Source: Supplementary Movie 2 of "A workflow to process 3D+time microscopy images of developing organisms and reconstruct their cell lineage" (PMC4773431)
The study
The authors build software that detects, segments and tracks cells in 3D time-lapse images of live zebrafish, ascidian and sea urchin embryos.

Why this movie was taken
It is the unprocessed ascidian example. A Phallusia mammillata embryo, dechorionated and injected before fertilization with H2B-eGFP mRNA, which labels nuclei, was imaged whole by two-photon laser scanning from gastrulation to tailbud stage. Single panel: 3D rendering of the nuclear raw data, nuclei in blue-green; membranes are not shown. The label reads animal view, circum notochord side up (the paper's still figure of its ascidian example says vegetal view). The clock gives hours post fertilization, 5.00 to 8.30, apparently decimal hours; time step 180 s. No scale bar; the imaged field was about 350-385 µm wide, depending on which of two ascidian data sets this is (probably Pm1).

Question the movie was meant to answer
How do the number, arrangement and positions of nuclei, and the overall form of the embryo, change over this period?

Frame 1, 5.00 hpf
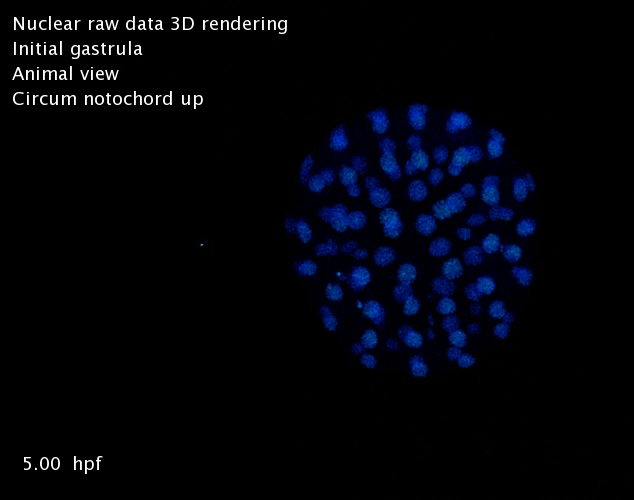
The embryo is a *Phallusia* gastrula, a chordate built from very few cells. In ascidians the cleavage pattern is nearly invariant and bilaterally symmetric, and many cells are already fate-restricted when gastrulation starts, at roughly 110 cells. From other work, vegetal endoderm cells first constrict apically, then shorten along their apicobasal axis to drive invagination. Notochord and other mesoderm precursors follow as the ectoderm spreads over them. Later the neural plate rolls up, and notochord cells intercalate to help extend the tail. H2B-eGFP sits in chromatin, so the movie can report divisions and nuclear positions, but cell shape and tissue identity must be inferred.

At 5.00 hpf the embryo is still a compact, nearly round ball with no trunk or tail. Its large nuclei are widely spaced, as expected when each still serves a sizeable cell, and several dozen can be distinguished. Many overlap or look doubled, probably because near and far cell layers are superimposed, so these need not be sister pairs. Most nuclei are rounded with diffuse histone signal, suggesting interphase, and I see no unmistakable mitotic figures. The tiny bright specks beside a few nuclei could be polar bodies or chromatin debris. The paper's fate-coloured tracking of this embryo puts what looks like epidermis nearest the viewer, an arc of presumed notochord precursors beneath it toward the circum-notochord end, and presumed germline cells at the opposite end. This supports the animal-view label, makes the circum-notochord end anterior, and places any invagination on the far side, where it cannot be judged.

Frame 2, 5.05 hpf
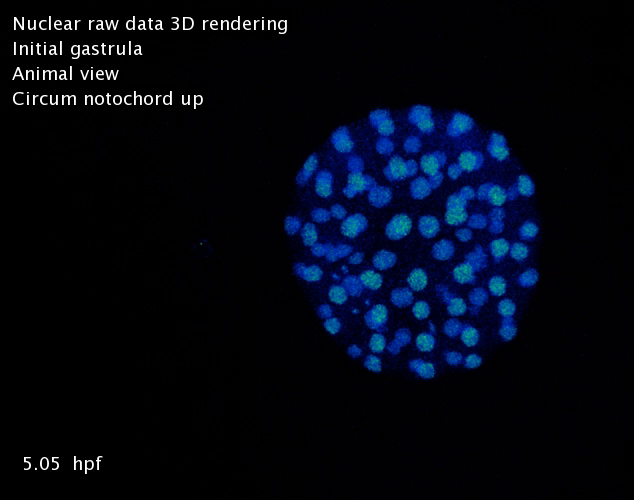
The gastrula appears to stay in interphase over these three minutes. Its nuclei remain round with diffuse, finely mottled histone, and I see no clear metaphase plates or separating daughters. The embryo also keeps its compact, nearly round form, so no invagination or elongation can be read here.

Nearly all nuclei brighten together, along with a faint haze filling the embryo. That is too fast and uniform for new H2B-eGFP synthesis, so it is probably a change in acquisition or display. The haze may be unincorporated H2B-eGFP or autofluorescent cytoplasm.

Several overlapping nuclei have separated without dividing: brighter nuclei shift one way while dimmer partners lag or move slightly the opposite way. This coordinated parallax suggests a small turn of the whole embryo, or of the view, rather than cells migrating individually. It strengthens the earlier reading that many "doublets" are nuclei from near and far layers. The tiny specks persist as small bodies apart from the nuclei, but their identity remains open.

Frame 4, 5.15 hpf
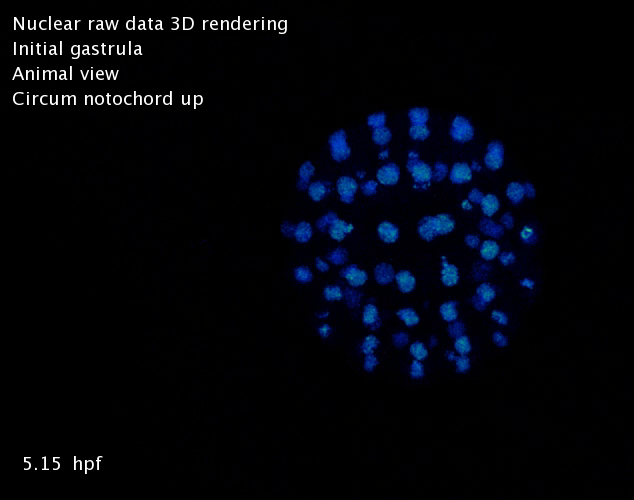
Part of the gastrula now appears to be entering mitosis. Until 5.10 hpf most nuclei stay round and diffuse. By 5.15, many on the side opposite the circum-notochord end, and along one flank, have become smaller, angular and clumpy, as expected when chromosomes condense. One flank nucleus has become a bright ring, probably a prometaphase or metaphase chromosome ring seen end-on. Larger central nuclei remain round, so entry is staggered, in keeping with lineage-specific cell-cycle timing in ascidians. I see no convincing anaphase pairs at the surface; the doubled central shape comes from two nuclei already side by side.

Nuclei and haze dim together, probably because display or acquisition changed, since nuclear breakdown alone would tend to raise cytoplasmic H2B-eGFP.

Deeper cells are probably condensing too, and slightly earlier. Dotted clusters the size of a small nucleus appear at two roughly mirror-image deep sites by 5.10, and more lie beside and between the surface nuclei by 5.15, as expected of separate condensed chromosomes. Overall form is unchanged.

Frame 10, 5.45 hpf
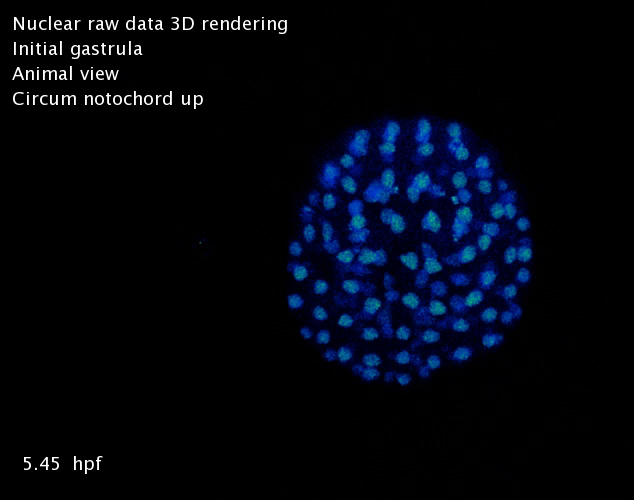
The gastrula has completed a staggered round of divisions across much of its near surface, and its cells have returned to interphase. The cells that were condensing at 5.15 lead: they form metaphase plates by 5.20 and separate their chromatids by 5.25. Cells near the circum-notochord end follow, and the large central cells trail slightly, still in early anaphase at 5.30. Each division takes only a few minutes, and by 5.40 chromatin has largely decondensed.

Many central cells separate daughters side to side, while rows nearer the circum-notochord end separate along the perpendicular axis, suggesting regional spindle control. The daughters' smaller, closer nuclei fit cleavage without growth, probably adding ectoderm cells to cover the embryo.

Large, dim rim nuclei and some deeper nuclei stay uncondensed, so cycles are probably lineage-specific. Other dim, dotted bodies resolve into separating pairs, so some deeper cells divide at about the same time as the surface. The embryo remains round.

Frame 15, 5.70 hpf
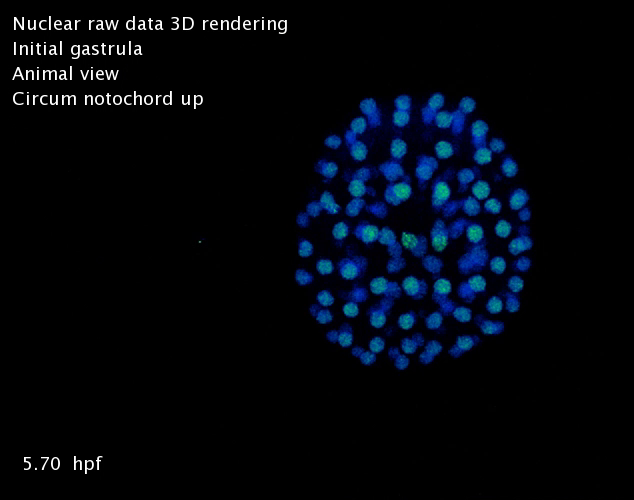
The gastrula's surface cells are now mostly in interphase and are becoming bilaterally ordered. Their nuclei round up and smooth out from the angular shapes left by mitosis, as chromatin decondenses and nuclei refill, and they form paired rows either side of a midline running toward the circum-notochord end.

Other lineages keep different time. Dim, deeper chromatin near that end is compact and clumpy around 5.50-5.55, then diffuse again by 5.65, suggesting a later division. Presumed notochord precursors are good candidates: in the paper's fate-coloured tracking of this embryo, about ten become nearly twenty between 5.50 and 5.60. In *Ciona*, ten notochord precursors divide twice to give the final 40 cells [PMC2966392]. From 5.60 to 5.70, two midline-flanking surface nuclei become brighter and coarsely speckled without dividing. They are probably just the nuclei nearest the viewer; nothing here shows that they have begun to condense.

The embryo is also slightly longer and narrower. Its nuclei all shift toward the circum-notochord end, most strongly in that half, widening a central nucleus-poor gap. A roll of the whole embryo explains most of this, because the tracked nuclei move as one body, though slight early stretching is possible. The tracking puts epidermis around the gap, so it is not a blastopore.

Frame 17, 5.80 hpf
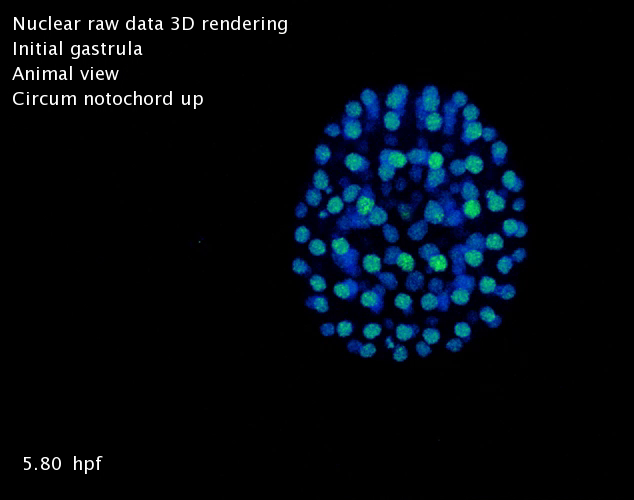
The gastrula's surface cells stay mostly in interphase while the whole embryo rolls. The two speckled midline nuclei fade from view without dividing: the left one shrinks to a faint spot, and the other is lost against a larger dim nucleus. They fade as the roll carries them across the part of the surface nearest the viewer, while the next row of surface nuclei brightens as it approaches the same place. The fading pair has therefore probably passed the front limit of the imaged volume rather than sunk inward, and the deep nuclei in the gap are simply uncovered. The paper's tracking colours this region as epidermis, so no internalisation need be invoked.

A few cells divide on their own schedule. On the two flanks, roughly mirror-image nuclei become compact and clumpy by 5.75; by 5.80 the left one appears to have separated into two small chromatin masses, while the right is unresolved. Such pairing fits bilateral, lineage-specific timing. The outline narrows slightly toward the circum-notochord end.

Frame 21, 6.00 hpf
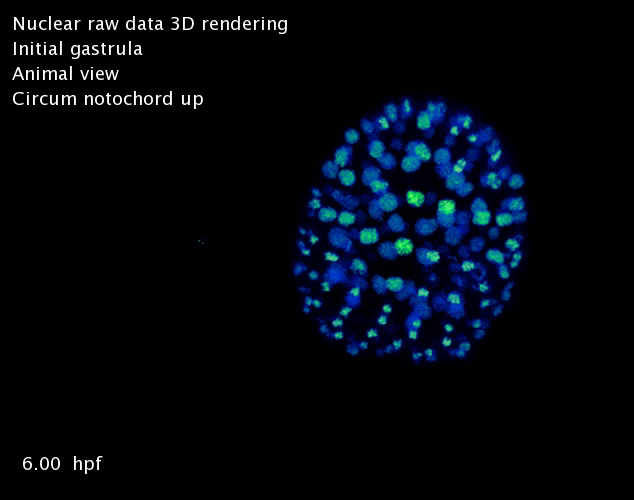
The gastrula begins another round of division, sweeping from the side opposite the circum-notochord end. Chromosomes condense there from 5.85, and by 5.95-6.00 many cells are at metaphase or have separated small daughter chromatin masses, with condensation advancing up both flanks. The same region led the last round at 5.15, so its cycle lasts roughly 40-45 minutes. A separate group near the circum-notochord end divides too: one flank shows metaphase plates at 5.95 and probable anaphase by 6.00, ahead of its mirror side. Most large central nuclei stay in interphase. In later *Ciona* epidermis, patterned Cdc25 transcription times such waves; something similar is a guess here.

The speckled midline pair returns to view: the left nucleus brightens again from 5.90, and a bright, blocky nucleus reappears where the right one vanished, both perhaps entering prophase. The embryo's axis also tilts as the roll continues.

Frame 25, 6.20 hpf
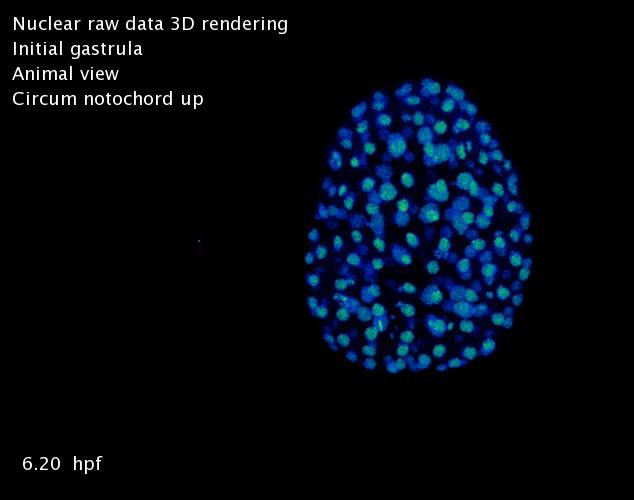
The gastrula completes its division wave as the central, midline-flanking cells divide last, the speckled pair among them. Their chromosomes form transverse metaphase plates by 6.05, separate mostly along the embryo's axis around 6.10, and decondense into small interphase nuclei by 6.20. These cells last divided near 5.30, giving a cycle of about 45-50 minutes, and many had then divided side to side, so their spindles have turned about 90°. Such alternation tends to follow the long axis of the cell [PMC4978527], and spindles of earlier ascidian embryos align with the longest apical axis [PMC5319837], so cell shape is a likely guide here. The membrane invagination that orients *Ciona*'s last epidermal division is described in a later cycle.

Large, dim nuclei beneath stay in interphase, fitting an animal-side view of ectoderm over deeper lineages. A few probably deep cells condense late: dotted clumps persist and a narrow metaphase plate appears opposite the circum-notochord end.

The embryo appears to lengthen by roughly 9% and tapers toward the circum-notochord end. Nearly half of this comes in one three-minute step as its outline swings round, so rotation probably explains much of it, although axial divisions and rearrangement of deeper tissue could contribute.

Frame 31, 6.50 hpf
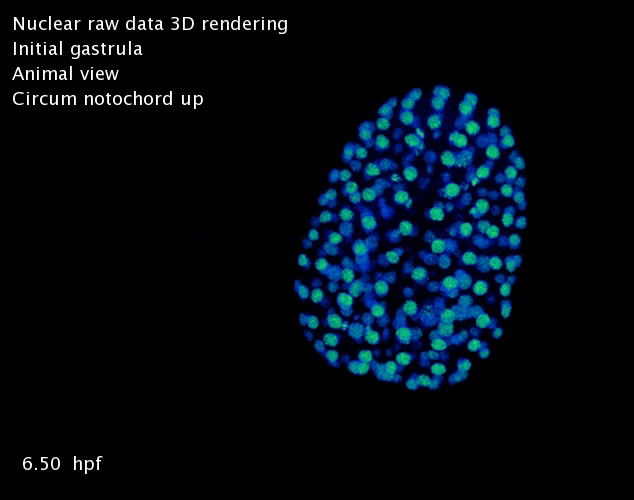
The embryo's deeper cells now do most of the dividing while its surface layer rests in interphase, so the two layers are out of phase. Nearly all surface nuclei are round, finely mottled and larger than at 6.20, as nuclei refill after mitosis, and they sit in evenly spaced rows like a single-layered epithelium, probably epidermis. None of these surface cells clearly re-enters mitosis.

Beneath them, chromosome clumps appear at scattered sites from 6.25. Small plates and at least one closely separated pair lie near the midline by 6.35, and condensed figures remain toward the circum-notochord end at 6.45-6.50. Several large, dim nuclei there give way to smaller ones, fitting division of deep cells, though the continuing tilt could hide some. Notochord precursors are probably not among them: in the paper's fate-coloured tracking of this embryo they stay near twenty throughout. Neural and other mesoderm precursors are better candidates, but nuclei alone cannot say.

The embryo leans further and becomes only slightly longer and narrower. With few surface divisions, any real elongation probably reflects cell rearrangement or shape change.

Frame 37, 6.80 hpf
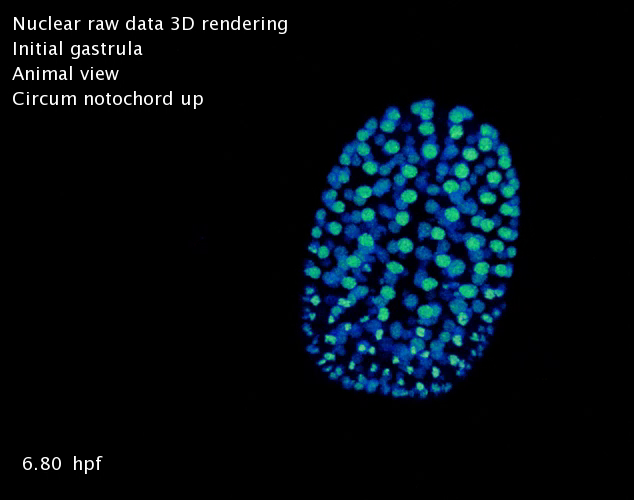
The gastrula's surface layer starts its third division wave of the movie, again at the end opposite the circum-notochord end. The first chromosomes condense there by 6.65, metaphase plates and separating pairs appear by 6.70-6.75, and by 6.80 mitotic figures fill roughly the last third of the visible surface. The front climbs the flanks ahead of the midline, where nuclei, like those toward the circum-notochord end, remain large and round in interphase. Some nuclei at the wave's origin are already small and more diffuse, probably daughters leaving mitosis.

This region divided near 5.25 and 5.95, so its cycle holds at about 45 minutes. The repeated order could come from timing offsets inherited from the last round, from renewed regional regulation, or both. The tracked version colours the epidermis at this end differently from that of the circum-notochord half, so the leading and lagging cells probably belong to different lineages.

Beneath, scattered clumped figures until about 6.70 show deeper cells finishing their own round. The embryo narrows by about 5% without lengthening or changing its lean, so either a continuing roll about its long axis or real narrowing could account for it.

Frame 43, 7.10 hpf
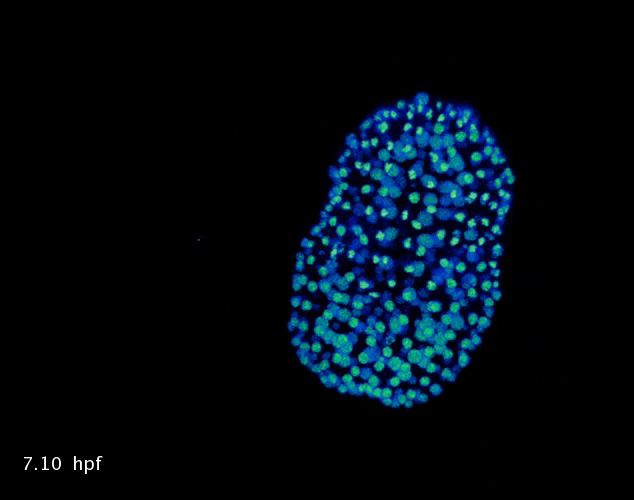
The embryo finishes most of its third surface division round, and its two halves begin to look different. Cells at the wave's origin have small interphase nuclei by 6.95, while condensation climbs the flanks. A separate group near the circum-notochord end starts on one flank by 6.85-6.90. Cells across the central and circum-notochord halves mostly reach metaphase around 7.00, and compact daughter pairs follow at 7.05-7.10. Many resolvable central pairs lie side to side, suggesting that spindles have turned back from last round's mainly axial orientation.

Central cells now trail the origin by roughly 15-18 minutes, against about 6 last round. Their cycle has stretched to about 55 minutes, so inherited offsets alone are insufficient; regional timing control, perhaps of G2 length, is likely. Deeper, presumed notochord precursors go through what is probably their final division: in the paper's fate-coloured tracking they rise from about twenty-four toward forty. In *Ciona*, the last notochord division falls in the middle neurula [PMC2966392].

One flank indents by 7.00-7.10, close to where the tracked version changes from one epidermal colour to the other, and the embryo lengthens by about 4%. Presumed notochord cells now lie mostly in the half opposite the circum-notochord end, so that half should form the tail and the circum-notochord half the trunk. Continuing rotation may exaggerate the dent, and intercalation cannot be seen here.

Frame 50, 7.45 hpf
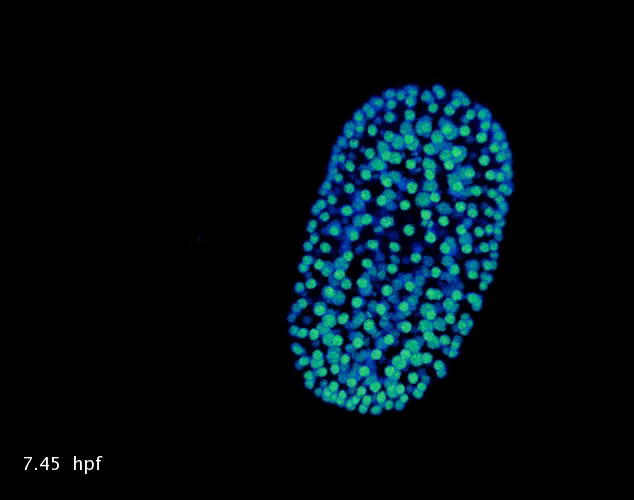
The embryo's surface layer finishes its third division round and returns to interphase, while deeper cells keep dividing. The last surface divisions are on the flank that had been indented, where small, compact daughter chromatin masses persist to about 7.20. By 7.30 surface nuclei are round, larger and evenly spaced, as expected when chromatin decondenses and nuclei refill, and no new surface wave begins by 7.45. Small clumps and a narrow plate near the midline at 7.35-7.45 are probably mitoses of deeper cells, repeating the out-of-phase layering of 6.50.

The flank indentation smooths out by about 7.30, leaving the circum-notochord half slightly the broader. The dent accompanied that flank's divisions, so mitotic rounding may have briefly deformed the epithelium, although rotation could also explain it.

The embryo lengthens by about 8% and its opposite half narrows by about 10%. With surface divisions over, that fits cell rearrangement or shape change in the future tail, possibly including deep convergent extension, which nuclei here cannot confirm.

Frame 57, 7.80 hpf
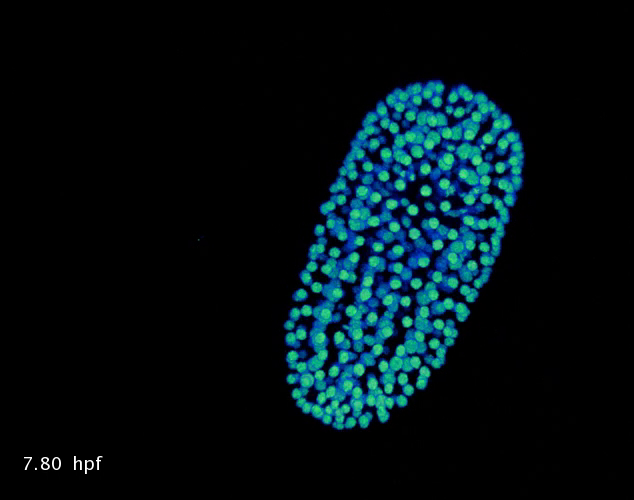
The embryo is elongating without a new surface division wave, so cell rearrangement or shape change probably drives it. It lengthens by about 8% and narrows, mainly in the half opposite the circum-notochord end. There, nuclei draw into longitudinal files separated by nucleus-poor strips, clearest from 7.60, as expected of tail tissues aligning along the axis. In the paper's fate-coloured tracking of this embryo, presumed notochord cells there draw together from a broad patch into a narrow midline column. *Ciona*'s 40 notochord cells likewise intercalate mediolaterally into a single row [PMC2966392], so convergent extension is a good candidate, although individual exchanges cannot be followed here and rotation could bring deep files into view.

Surface nuclei stay round and finely mottled. At the earlier wave origin, cells last divided around 6.75, so their cycle already exceeds an hour, against about 45 minutes before. In *Ciona*, low Cdc25 holds epidermal cells in a long G2 during neural tube closure; a similar pause is likely here, though the closure itself is not visible. Small chromatin clumps near the midline of the other half suggest that some deeper cells still divide.

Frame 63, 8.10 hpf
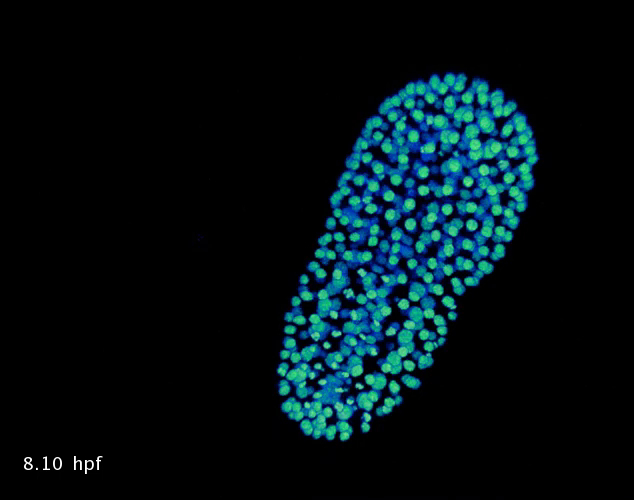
The embryo's surface layer ends its long interphase and starts a fourth division wave, again at the end opposite the circum-notochord end. The first chromosomes condense near that tip by about 7.95. Small bright clumps and plates multiply there at 8.00-8.05, and by 8.10 mitotic figures reach about mid-length, mostly near the midline while most flank nuclei stay round. Flanks led last time, so regional timing has changed or rolling shows different tissue. Cells at this end last divided around 6.75, so this cycle took about 70-75 minutes, which strengthens the case for a prolonged G2. If the surface cells began the movie in their eighth cycle, as expected near the 110-cell stage, this would be their eleventh division, the last for *Ciona* epidermis [PMC4978527]. Some small figures are probably deeper cells, as are the scattered clumps in the other half.

The embryo lengthens by roughly 8%, about two-thirds of it by 8.00, before many cells divide, so rearrangement or shape change still probably drives extension. A waist forms from 8.00, with one flank clearly indented by 8.10. The narrower dividing half is the forming tail and the broader half the trunk, although rolling could exaggerate the waist.

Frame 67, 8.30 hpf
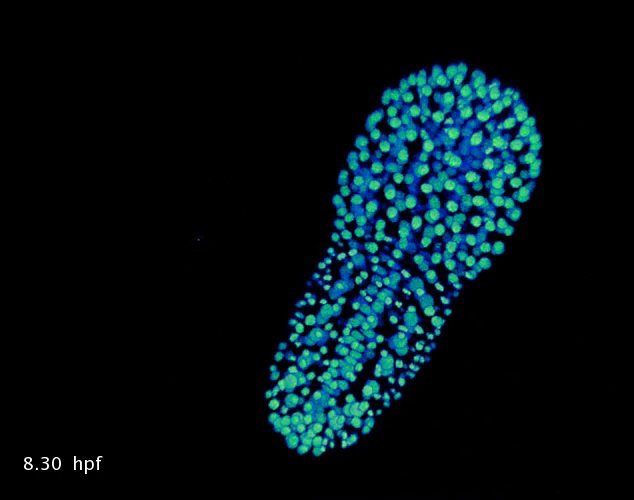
The embryo reaches a tailbud form as its future tail narrows and its surface cells divide, while the trunk surface stays largely in interphase. The wave spreads from the midline to the flanks: one flank fills with condensed figures and small daughter pairs from near the tip by 8.20 to the waist by 8.30. The other follows less tidily, with plates and pairs near the waist at 8.25-8.30. At 8.20 many compact plates lie across the tail, so these spindles probably point along its axis, as in *Ciona*'s last epidermal division [PMC4978527]. The front nearly stops at the tail-trunk boundary, where the paper's fate-coloured tracking also changes from one epidermal colour to the other, so lineage-specific cell-cycle control is likely.

The embryo lengthens by about 7%, and both flanks now indent, so rolling alone is a poor explanation for the waist. Division adds smaller cells, but deep convergent extension probably still drives elongation. Stacked, transversely elongated nuclei form a clearer midline column, flanked by files of large, dim nuclei. The tracking places presumed notochord cells along this column, with probable nerve cord overlapping them, and presumed muscle cells in the lateral files, though superimposed nuclei could mimic large ones and intercalation itself is not resolved.

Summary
The *Phallusia* embryo builds a tailbud from few cells by combining patterned divisions with changes in tissue shape. At 5.00 hpf it is a nearly round gastrula with large, widely spaced nuclei, seen from the animal side. Surface cells, probably epidermis, then divide in waves at about 5.15-5.40, 5.85-6.20 and 6.65-7.20. Each wave starts at the end that becomes the tail, and nuclei become smaller and closer, as expected of cleavage without growth. Deeper cells keep other times, dividing conspicuously at 6.25-6.50 while the surface rests. In the paper's fate-coloured tracking, presumed notochord precursors go from about ten to twenty near 5.55 and toward forty by about 7.3, matching their known two final divisions in *Ciona* [PMC2966392]. The surface then pauses: cells at the wave origin take about 70-75 minutes to their fourth division, against about 45 before, probably through a longer G2. Elongation continues through this pause, and nuclei form longitudinal files from 7.60, so cell rearrangement or shape change probably drives it. From 7.95 a fourth wave crosses the future tail and nearly stops at the trunk boundary by 8.30. Invagination, neural tube closure and notochord intercalation are not directly visible.

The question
Nuclei increase from roughly 110 near 5.05 to about 500 or more at 8.30 in the paper's tracked version, whose overlapping dots prevent exact counts. The gain comes mainly through the surface waves plus scattered deep divisions. Nuclei become smaller and denser, forming paired rows beside a midline (5.70), an evenly spaced surface layer over larger deep nuclei (6.20-7.45), then a midline column with lateral files in the tail (8.30). The embryo changes from ball to oval (6.20), elongated oval (7.45) and trunk with tail (8.30), becoming nearly 1.6 times longer; the circum-notochord end becomes the trunk. The movie answers the form question clearly and the others partly: overlap prevents exact counts, while rolling and absent membranes limit depth, identity and individual paths. Rolling probably explains much of the apparent lengthening near 6.10-6.20.

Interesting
1. The fourth surface wave fills the tail but nearly stops at the tail-trunk boundary (8.10-8.30), which is also where the tracked epidermis changes fate colour. Lineage-specific control of mitotic entry, perhaps through Cdc25, could be responsible. I am fairly confident of the pattern, but the mechanism is a guess, and trunk cells may simply divide after the movie ends. Longer imaging, a cell-cycle reporter and *cdc25* perturbation would test this.

2. Central surface cells mostly separate side to side near 5.30, along the axis near 6.10, then side to side again near 7.05. Many tail plates lie transversely at 8.20, fitting axial division. Alternating spindles could spread cells evenly in both directions, and in *Ciona* the last epidermal division is axial whatever the cell shape or previous axis [PMC4978527]. Confidence is moderate, because not all pairs resolve. Tracked lineages with membrane and microtubule labels would show whether cell shape, membrane invaginations or inherited centrosome positions orient them.

3. The embryo lengthens by about 14% between 7.45 and 8.00, before the fourth wave is widespread. A prolonged interphase may keep the epithelium stable while deeper tissues extend, since a flank dent at 7.00-7.25 coincided with divisions. Confidence is low to moderate, because rolling affects apparent shape. Forcing early mitosis in the epidermis, or blocking notochord intercalation, and measuring 3D shape would test this.

